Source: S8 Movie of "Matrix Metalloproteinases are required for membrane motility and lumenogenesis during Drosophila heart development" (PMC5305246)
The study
The authors ask what the two Drosophila matrix metalloproteinases, the secreted Mmp1 and the membrane-anchored Mmp2, do in embryonic heart development. They film live embryos lacking one or both enzymes, or with altered Mmp2 levels. Heart cells (cardioblasts) lie in two rows, one on each side of the embryo, and normally migrate collectively to the dorsal midline.

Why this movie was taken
It shows the stage of collective migration in an mmp1,mmp2 double null mutant embryo, for comparison with wildtype and single mutants. Green is tup-GFP, marking cardioblast nuclei; red is the actin-binding Moesin-mCherry, driven by mef2-GAL4 in heart and body wall muscle cells, used to see cell protrusions. Single panel, dorsal view, posterior to the right. Each frame is a projection of a 20–30 µm z-stack (1 µm steps), taken every minute for about 30 min; the printed clock runs from 0 to 28 min in the usable frames. Scale bar 25 µm.

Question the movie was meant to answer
Without both enzymes, how do the two cardioblast rows move and stay arranged over time, and what protrusions are seen at their leading edges?

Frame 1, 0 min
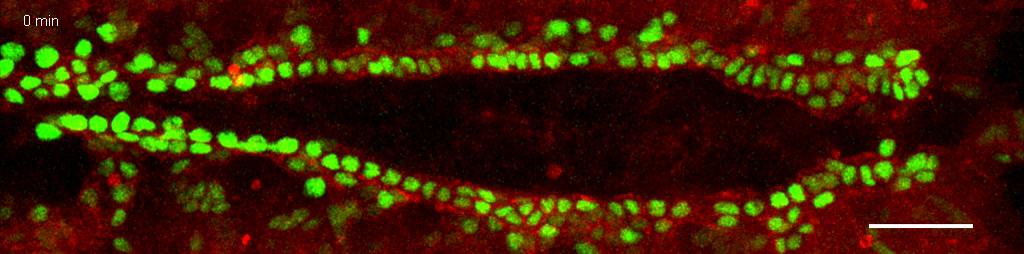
The embryonic Drosophila heart is built from two rows of cardioblasts that migrate as sheets to the dorsal midline, beneath the closing epidermis, where partners meet and later enclose a lumen. In normal embryos each row stays close to single file while its leading edge extends actin-rich filopodia and lamellipodia. Matrix metalloproteinases cleave matrix and surface proteins, so losing both secreted Mmp1 and membrane-anchored Mmp2 could alter cell adhesion, guidance or protrusive activity. This movie tests how the rows advance without either enzyme.

Here the cardioblasts are mid-migration. Tup-GFP nuclei show the two rows about 9 µm apart anteriorly, about 35 µm apart mid-heart and roughly 20 µm apart at the posterior end, so no stretch has clearly joined. Both rows are recognisable and mostly continuous, but order is uneven: single-file stretches alternate with small gaps and with places where nuclei double up, notably toward the posterior and in the middle of one row. Some of the dimmer, more lateral nuclei are probably pericardial or other tup-expressing cells, and the projection can overlay depths, so not all crowding need be misplaced cardioblasts. Moesin-mCherry lines the medial edges thinly; distinct protrusions are hard to resolve in this one frame.

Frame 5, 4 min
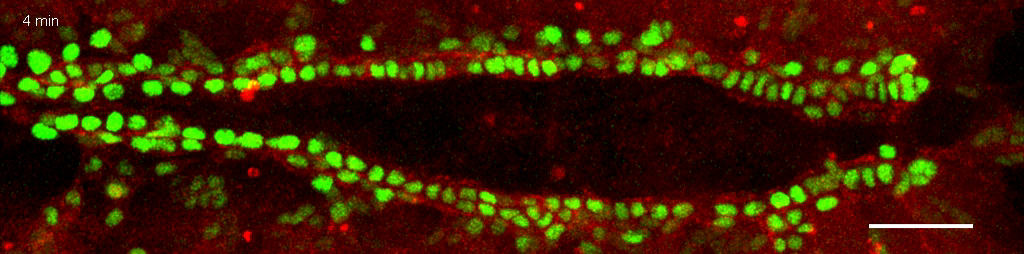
Both cardioblast rows are still converging without either enzyme, so loss of Mmp1 and Mmp2 has not stopped collective migration, but nearly all of this movement comes from one side. Over 4 min one row moves 1–2 µm toward the midline along its whole length while the other hardly moves. The mid-heart gap narrows by about 1.5 µm, the posterior gap by about 2 µm except at its very end, and the anterior gap by 1 µm at most. Dimmer lateral nuclei beside the advancing row travel about as far as its cardioblasts, so much of this advance may be passive carriage by the closing epidermis, or a slight roll of the embryo.

The cells keep their neighbours as they move. The gaps within both rows persist, as do the doubled stretches, suggesting that cell contacts hold but disorder is not quickly corrected. Within one anterior crowd, overlapping nuclei change outline and dim, probably by shifting in depth, yet remain doubled.

Moesin-mCherry still outlines the medial edges, with a short, bead-like projection from one posterior row but no contact across the gap. A pair of joined, round Moesin-bright bodies crosses the anterior row medially by about 4 µm in 2 min, faster than the cardioblasts move; its identity is unclear.

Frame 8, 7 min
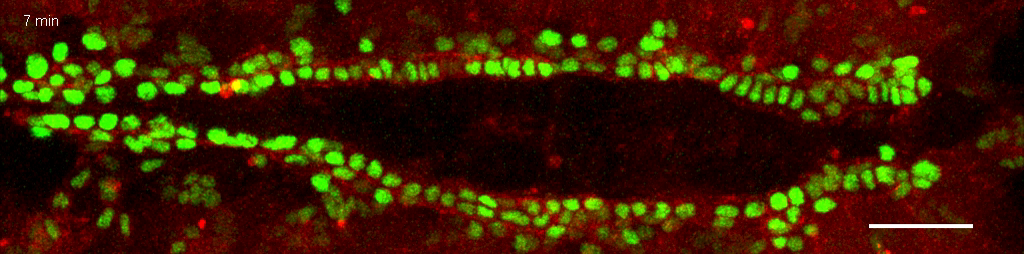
Cardioblast advance toward the midline has slowed, but the double-mutant rows have not stopped or come apart. Over 3 min the anterior and mid-heart gaps each close by only about 0.5 µm, barely above frame-to-frame flicker, and the posterior gap is unchanged. The clearest movement is along the body axis: both anterior rows and their lateral neighbours slide 1–2 µm anteriorly, while mid-heart cells shift by 1 µm or less. This shared slide is more likely local tissue stretch or embryo movement than migration.

Neighbours stay together. The same gaps and doubled nuclei persist mid-heart, so neither defect is being repaired at this pace.

Moesin-mCherry still marks a thin medial edge, with no new long protrusion resolved and no contact across the gap. The Moesin-bright pair now runs anteriorly along its row at about 1.7 µm/min, two to three times as fast as the cardioblasts beside it are sliding. It is therefore not part of the leading edge; it may be a hemocyte carrying labelled debris.

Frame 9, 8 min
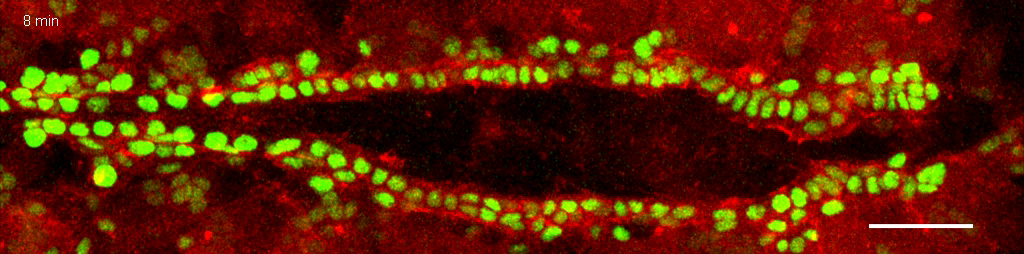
The two cardioblast rows come closer by more in this step than in any other minute so far, but the step cannot be read as a burst of migration. One row shifts 2–3 µm medially along most of its length, with lateral nuclei beside it moving 1–2 µm the same way, while the other moves about 1 µm anteriorly away from it and hardly at all mid-heart. The gap therefore narrows by about 2–3 µm where the rows diverge and posteriorly, and by 0.5–1.5 µm mid-heart. At the same instant a large, round nucleus appears beside one anterior row, other nuclei vanish, and Moesin-mCherry jumps by about half across the whole field. A break in recording, with new detector settings and a shift or roll in depth, explains this combination better than sudden cardioblast movement; more time may have passed than the one minute on the clock.

Cell order survives: single-file stretches, gaps and doubled nuclei are still recognisable, supporting intact neighbour contacts.

The general brightening is not actin recruitment to the leading edge. It does make short, ragged medial protrusions easier to see where the posterior rows face each other, though the space between their tips is still as dark as the open gap. Cardioblasts therefore appear able to make protrusions without either enzyme, and may have been making them unseen before. The Moesin-bright pair probably continues anteriorly past neighbouring nuclei.

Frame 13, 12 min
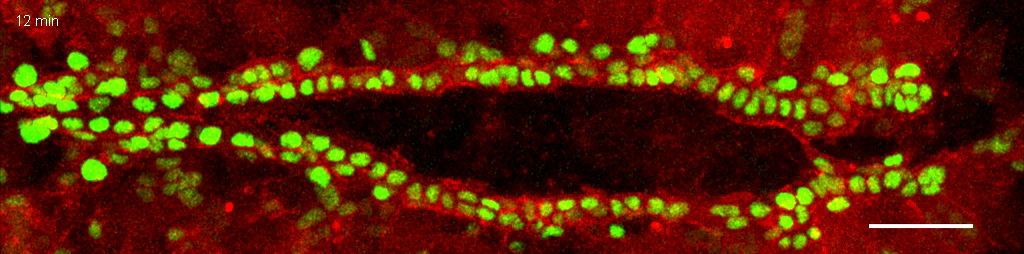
The posterior cardioblast rows now appear to make their first contact across the midline, so losing both MMPs does not prevent protrusions from reaching the opposite side. The ragged medial edges that faced each other at 8 min draw together from 9 min. By 11–12 min a Moesin-mCherry strand about 1 µm wide runs from one row to the other, and a gap remains posterior to it. The strand gains signal minute by minute while the background does not brighten, so it is not a brightness effect, though projection could overlay processes at different depths. A nucleus at the base of the strand elongates and moves about 2 µm medially, perhaps drawn in by tension.

Anterior partners close steadily from about 6 to 4.7 µm, while the mid-heart gap loses only about 1 µm. Local closure therefore differs along the heart. Doubled nuclei persist, and some spaces within a row are growing: where the rows diverge anteriorly, three neighbouring nuclei of one row spread from about 17 to 20 µm end to end, as cells on one side slide anteriorly and those on the other slightly posteriorly. The row is being stretched there, so contact forms without the rows becoming more orderly.

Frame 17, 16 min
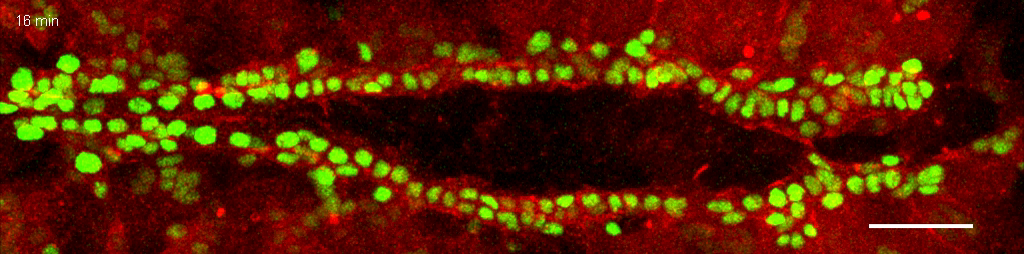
The posterior rows keep their contact across the midline for these 4 min, but it does not spread into a closing seam. The Moesin-mCherry strand thins around 14–15 min and is about 2 µm wide at 16 min. The facing edge now tapers to it and the nucleus at its base stays elongated, so it probably bears tension.

Elsewhere, closure is slow and uneven. The most anterior partners barely approach, while those nearer the point where the rows diverge still close by about 1 µm. The mid-heart gap loses about 1 µm, mostly through one row. Anterior nuclei slide 1–2 µm anteriorly, and some lateral ones move medially while the rows do not, which suggests tissue movement and crowding rather than cardioblast advance.

The leading edges do send out single long processes. At 16 min a forked Moesin process reaches about 4 µm from one row into the space where the rows diverge. In the mid-heart gap a faint stalk at 12–13 min becomes a bright, bent rod from 14 min, its tip about 6 µm from the row's edge; a dim stalk joins its base to that edge, so it is probably a filopodium whose outer part lies best in focus, though a lying cell fragment is possible.

Gaps and doubled nuclei persist. One flattened nucleus beside the anterior row fades behind it, more likely a depth change than correction of the doubling.

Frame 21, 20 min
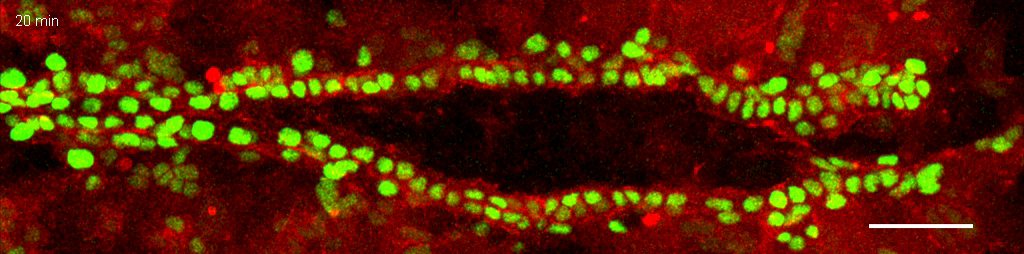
The posterior contact across the midline holds without zippering the rows shut, and a second cell moves in to join it. An elongated nucleus lying medial to one row slides about 5 µm anteriorly along that row's leading edge, roughly 1.2 µm/min, past row nuclei that stay still, until it lies end to side with the nucleus at the base of the Moesin-mCherry strand. It brightens as it goes, so it also changes depth. Not every cell therefore keeps its neighbours; whether this one is a displaced cardioblast or another tup-expressing cell is unclear. The base nucleus, which pointed into the strand, now lies flatter along the row, perhaps pushed by the newcomer or released from pull. The strand never breaks: it is 2–3 µm wide at 17–19 min and a little narrower at 20 min.

Closure elsewhere remains slow. The mid-heart gap loses about 1 µm, and anterior partners approach by 0.4–1 µm while sliding anteriorly together. Gaps and doubled nuclei persist.

Where the rows diverge anteriorly, cardioblasts show short, ragged and branched Moesin protrusions at 17–18 min, and fine processes remain at 20 min, while the bent mid-heart process shortens and dims. Protrusive activity continues without either enzyme.

The Moesin-bright pair leaves the anterior row laterally, and another round body appears beside the opposite row. This independent movement fits hemocytes, but does not identify them.

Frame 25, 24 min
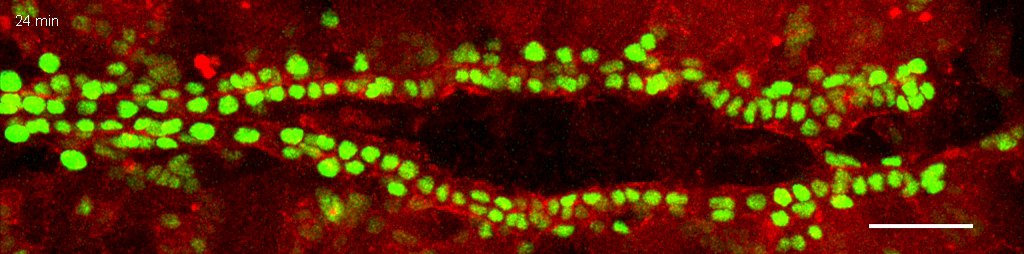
The cardioblasts show their broadest protrusive activity so far where the rows diverge anteriorly. A Moesin-mCherry sheet continuous with one row spreads into the space between the rows, shrinking the dark interval from about 3 to 1 µm near the fork and from about 6 to 2 µm a little posterior to it. The nearby nuclei approach by only about 1 µm, so the edge runs ahead of its cell bodies, as a lamellipodium would, although labelled tissue at another depth could look similar. A dark slit remains beside the opposite row, and no lasting bridge is resolved.

The posterior contact survives. Its strand narrows to about 1 µm at 21–22 min, then widens to about 3 µm by 24 min, where the edge of one row tapers to a point joined to the opposite side. The two elongated nuclei at its base now overlap into one bar along the leading edge. The bond varies rather than failing, but it still does not spread into a seam.

The mid-heart gap loses about 1.5 µm, almost entirely through the row that had been stationary over the previous 4 min, so the two sides take turns in leading. Doubled nuclei remain; shifting overlaps among anterior ones look like depth changes.

The Moesin-bright pair gains a third, dimmer lobe and moves 2–3 µm anteriorly and laterally, which strengthens the hemocyte reading without proving it.

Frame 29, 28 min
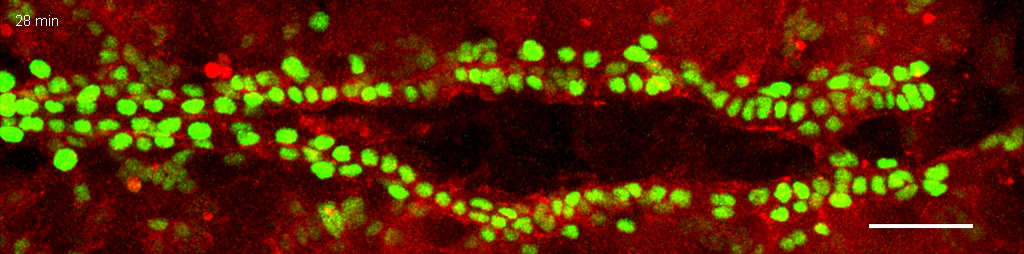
The double-mutant cardioblasts finish the movie still migrating and protruding, but the two rows have become neither orderly nor sealed. The mid-heart gap narrows by about 1–1.5 µm over much of its length, to roughly 24–26 µm, now led by the row that held still in the previous 4 min. In one stretch of that same row the cells do the opposite: several neighbours slip about 2 µm away from the midline, the row kinks, and the gap there widens to about 29.5 µm. Cells anterior to the kink have been sliding posteriorly into a crowded, doubled region, so the row may be buckling under compression. Anterior partners slide about 1 µm anteriorly without clearly approaching.

Where the rows diverge, the Moesin-mCherry sheet flickers in brightness but still fills most of the space. Short ragged processes also fringe a mid-heart row, but none bridges the wide gap.

In one anterior row, a bright nucleus that lay lateral to a dimmer cardioblast-row nucleus moves medially until the two touch at 27–28 min. This is lateral crowding adding to the doubling, though part of the overlap may be in depth.

The posterior contact persists and is broader, at least 3 µm by 28 min, yet the openings beside it remain. Contact is therefore possible without either MMP, but spreads only slightly here.

The lobed Moesin-bright body rotates and reverses, moving about 2.5 µm posteriorly against the tissue slide, supporting independent motility.

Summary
The embryonic heart forms as two rows of cardioblasts migrate to the dorsal midline, holding their neighbours while the leading edge extends actin-rich protrusions. Without Mmp1 and Mmp2, both rows keep advancing, slowly and unevenly. The mid-heart gap narrows from about 34 µm at 0 min to 24–26 µm at 28 min over much of its length, the rows taking turns in leading, while one stretch kinks away from the midline at the end. Between 7 and 8 min the recording breaks and the rows jump 1–3 µm closer, so that step is not a reliable migration rate. Anterior partners come within about 5 µm by 12 min, then slide anteriorly while closing slowly. Some motion is probably passive, because lateral nuclei move too.

The posterior rows make contact by 11–12 min through a Moesin-mCherry strand, which persists to 28 min and widens from about 1 to 3 µm or more without becoming a seam. From 16 min an elongated nucleus slides along the leading edge to join it. Where the rows diverge anteriorly, thin processes appear at 16–18 min and a broad Moesin-positive sheet fills most of the space from about 20 min. Doubled nuclei remain, and one row's internal spacing widens from about 14 to 21 µm across three nuclei, so the disorder is not corrected.

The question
Without both enzymes, the rows stay recognisable and move medially, but remain uneven, with gaps and doubled nuclei throughout and new crowding late on. Depth overlap in the projections could account for some of the doubling. Closure is slower than in the companion movies: the mid-heart gap shrinks by about 7 µm in 28 min (33 to 26 µm averaged along the mid-heart), against about 17 µm in wildtype and 11 µm in each single mutant. That is roughly 8 µm/h per row, compared with about 18 µm/h in the wildtype movie and a published wildtype cardioblast speed near 23 µm/h (PMC13227416). These are single embryos, so the difference fits slowed migration but does not prove it. The leading edges make short, ragged processes, a few long ones of 4–6 µm, a sheet at the anterior fork and one apparent bridge across the midline, so protrusion and contact do not strictly require either MMP. Along the wide mid-heart gap they are sparse, whereas the wildtype edge carries many filopodia at once. The dim Moesin signal before 8 min hides fine processes, and the final heart shape lies beyond this recording.

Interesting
1. The posterior contact lasts about 16 min and broadens only slightly. Opposing cells may adhere locally while uncleaved matrix or poor alignment blocks spread. I am fairly sure the contact persists, but unsure that it bears tension. In the wildtype movie the posterior rows close along a long front, so the failure to zipper may be abnormal. Laser-cutting it and measuring recoil, with matrix and adhesion markers in mutant and wildtype, would test this.

2. One row stretches where the rows diverge anteriorly and is crowded and kinked mid-heart. Cells of this row slide anteriorly at one end and posteriorly further back, so uneven axial movement may create both gaps and doubling. The movement is clear; the cause is a guess, and embryo roll could contribute. Tracking both rows in 3D against epidermal landmarks in several embryos would test it.

3. A pair of joined Moesin-bright bodies moves independently along the anterior row, gains a third lobe and reverses by 28 min. It may be a hemocyte that engulfed labelled muscle debris, implying motility without either MMP. The movement is clear, but identity is a guess; a separate hemocyte marker and a cell-death reporter would test it.

